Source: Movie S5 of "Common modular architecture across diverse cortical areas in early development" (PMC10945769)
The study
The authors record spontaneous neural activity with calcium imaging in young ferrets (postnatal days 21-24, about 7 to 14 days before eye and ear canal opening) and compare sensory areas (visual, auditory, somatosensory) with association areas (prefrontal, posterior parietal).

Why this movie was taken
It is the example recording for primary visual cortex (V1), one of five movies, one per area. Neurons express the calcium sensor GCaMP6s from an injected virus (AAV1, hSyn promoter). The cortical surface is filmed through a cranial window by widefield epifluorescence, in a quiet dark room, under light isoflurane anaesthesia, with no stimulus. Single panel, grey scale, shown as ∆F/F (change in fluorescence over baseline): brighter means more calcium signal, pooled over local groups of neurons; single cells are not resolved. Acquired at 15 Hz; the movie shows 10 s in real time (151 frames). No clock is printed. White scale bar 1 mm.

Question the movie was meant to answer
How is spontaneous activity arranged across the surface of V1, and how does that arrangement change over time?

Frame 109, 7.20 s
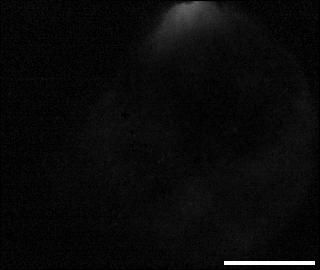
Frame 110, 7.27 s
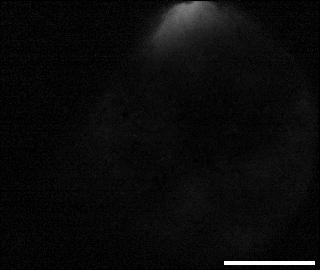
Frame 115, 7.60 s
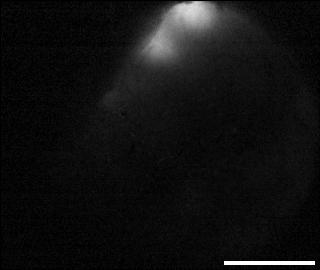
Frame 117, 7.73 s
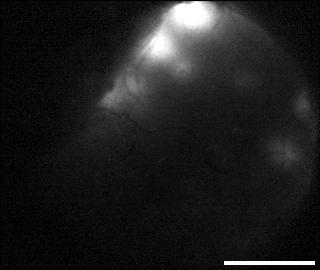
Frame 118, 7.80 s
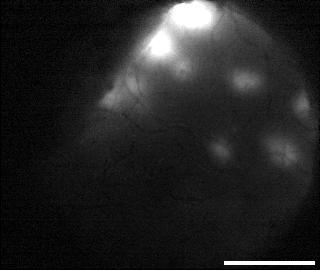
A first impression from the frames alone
Broad activity holds for about 0.3 s, then splits abruptly into two modules. Seen: the edge population rises as one diffuse band from about 7.07 s and stays nearly level to 7.47 s. By 7.60 s two compact groups about 0.5 mm apart flare with a dimmer bridge. Established: uniform drive yields modular patterns in this cortex, as expected from local excitation with wider suppression. Inference: this could be a spontaneous symmetry-breaking step, with a metastable unpatterned state before a threshold is crossed. The plateau is long compared with the flare, so simple linear growth of one pattern does not easily explain it.

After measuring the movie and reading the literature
Diffuse edge glow precedes two bright patches
In one recording of young ferret visual cortex, a blurred glow at the edge of the viewing window twice preceded the same two compact patches by about 0.3-0.4 s and once appeared without them, which fits separate activity at or beyond the edge better than an unpatterned state that splits, although the cause is untested.

The first reader saw broad activity hold along the window's apex and then split into two modules, and proposed symmetry-breaking from a metastable state. The order of events is real; the held state is not shown, and the mechanism is not supported.

What cannot be tested comes first. This file has no depth, no raw fluorescence and no view beyond the edge, so where the glow arises is inferred. My automatic onset survey did not show that diffuse onsets belong to edges (11 of 76 edge onsets, 34 of 122 interior). It is contaminated by ongoing bursts, but I drop that claim.

Seen. The signal rises from 7.07 to 7.33 s and is flat for only three frames. With the measured decay (0.94 per frame), input peaks at 7.27 s, falls 3.2-fold by 7.47 s, then surges. The dip shrinks to 1.4-fold if decay were as fast as 0.75 per frame. Module contrast stays within noise until 7.47 s, then reaches 18.5 and 41.8 (SD 0.73). The dimmed flare would have given 4.6-13.4, so modules of that shape were absent. Movement and saturation are excluded.

What the glow may be. It peaks at the tissue edge, about 0.06-0.13 mm outside the modules, and blurred modules do not reproduce it. Of three clear glows at this apex, two (3.1 and 7.3 s) were followed by modules at similar places and one (4.8 s) was not. The 4.8 s glow closely resembles the 7.3 s one (r 0.96) and serves as a template for it. But it came about 1.4 s after a flare that had not decayed, so tired modules could explain the failure, and its contrast is small rather than zero. The 3.1 s glow matches less well (r 0.83).

My reading, about 60%, is a separate, scattered source at or beyond the edge that often recruits modules, with slow indicator decay making the flat stretch. Unpatterned activity inside the window that leads the modules is about 20%, symmetry-breaking about 15%.

Other movies. None of four showed the two-step split in the onsets viewed.

Literature. The source paper analyses peak frames; Figs 1-3, S1-S4 and S6, viewed, show no onset sequence. The nearest paper opened, PMC12160389, already reports that events start locally and spread. What is left as new is a diffuse lead in two of three glows of one movie, which is little.

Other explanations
A. Symmetry-breaking from a held unpatterned state, about 15%. For: contrast is near zero and appears within one frame, in 2 events at this site. Against: drive falls rather than holds; the glow is edge-peaked; 1 of 3 glows did not split (but possibly refractory). Module 2 comes up at (158,48) and (160,48), the apex module at (191,21)/(212,16) and (197,14); fixed sites do not exclude a biased instability.
B. Real in-window, weakly patterned activity (deep layers, neuropil, incoming axons) that precedes superficial modules, about 20%. For: same sites followed 2 of 3 glows; the survey shows no edge preference. Against: this glow is brightest at the edge. Widefield cannot give depth.
C. Modules on from the start but hidden, about 2%. Against: dimmed-flare control. Very different early module shapes are not excluded.
D. Movement, saturation or repeated frames, about 1%. Against: checks.
E. Low baseline at the edge raising dF/F: may add to the brightness and to the edge peak; cannot give the timing. Not testable without raw fluorescence.

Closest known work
Nearest: PMC12160389 (opened in part): ferret visual cortex before eye opening, GCaMP8m, 50 Hz, deconvolved. Same: events usually start in part of the network and spread (mean 6.9% static). Differs: frames described as modular; no diffuse precursor in the passages read. Left as new here: only a diffuse edge lead of about 0.3-0.4 s, in 2 of 3 glows of one movie.
PMC11109213 (passages opened): uniform optogenetic drive becomes modular, sigmoidal with power. Same: the idea invoked. Differs: imposed drive; states that calcium imaging cannot settle timescales.
PMC7647397 (passages opened): modelled widefield light from a 1 mm deep source spreads over 0.86 mm (50%) to 3.9 mm (95%); mouse, no window edges.
PMC10945769: source paper, opened in part.
PMC12894368 (seen in search only): symmetry breaking in a modular network model.

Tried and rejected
Hidden flare-like modules. Blurred modules, R2 at most 0.57. Movement. Saturation. Decay constant: order of events unchanged from 0.75 to 0.97, but the size of the dip is not. Edge-only diffuse onsets: dropped; the survey gave 11 of 76 edge and 34 of 122 interior, and dim interior onsets have ring/core 0.5-0.7. The 9.7 s glow (r 0.84) is too dim and late to count.

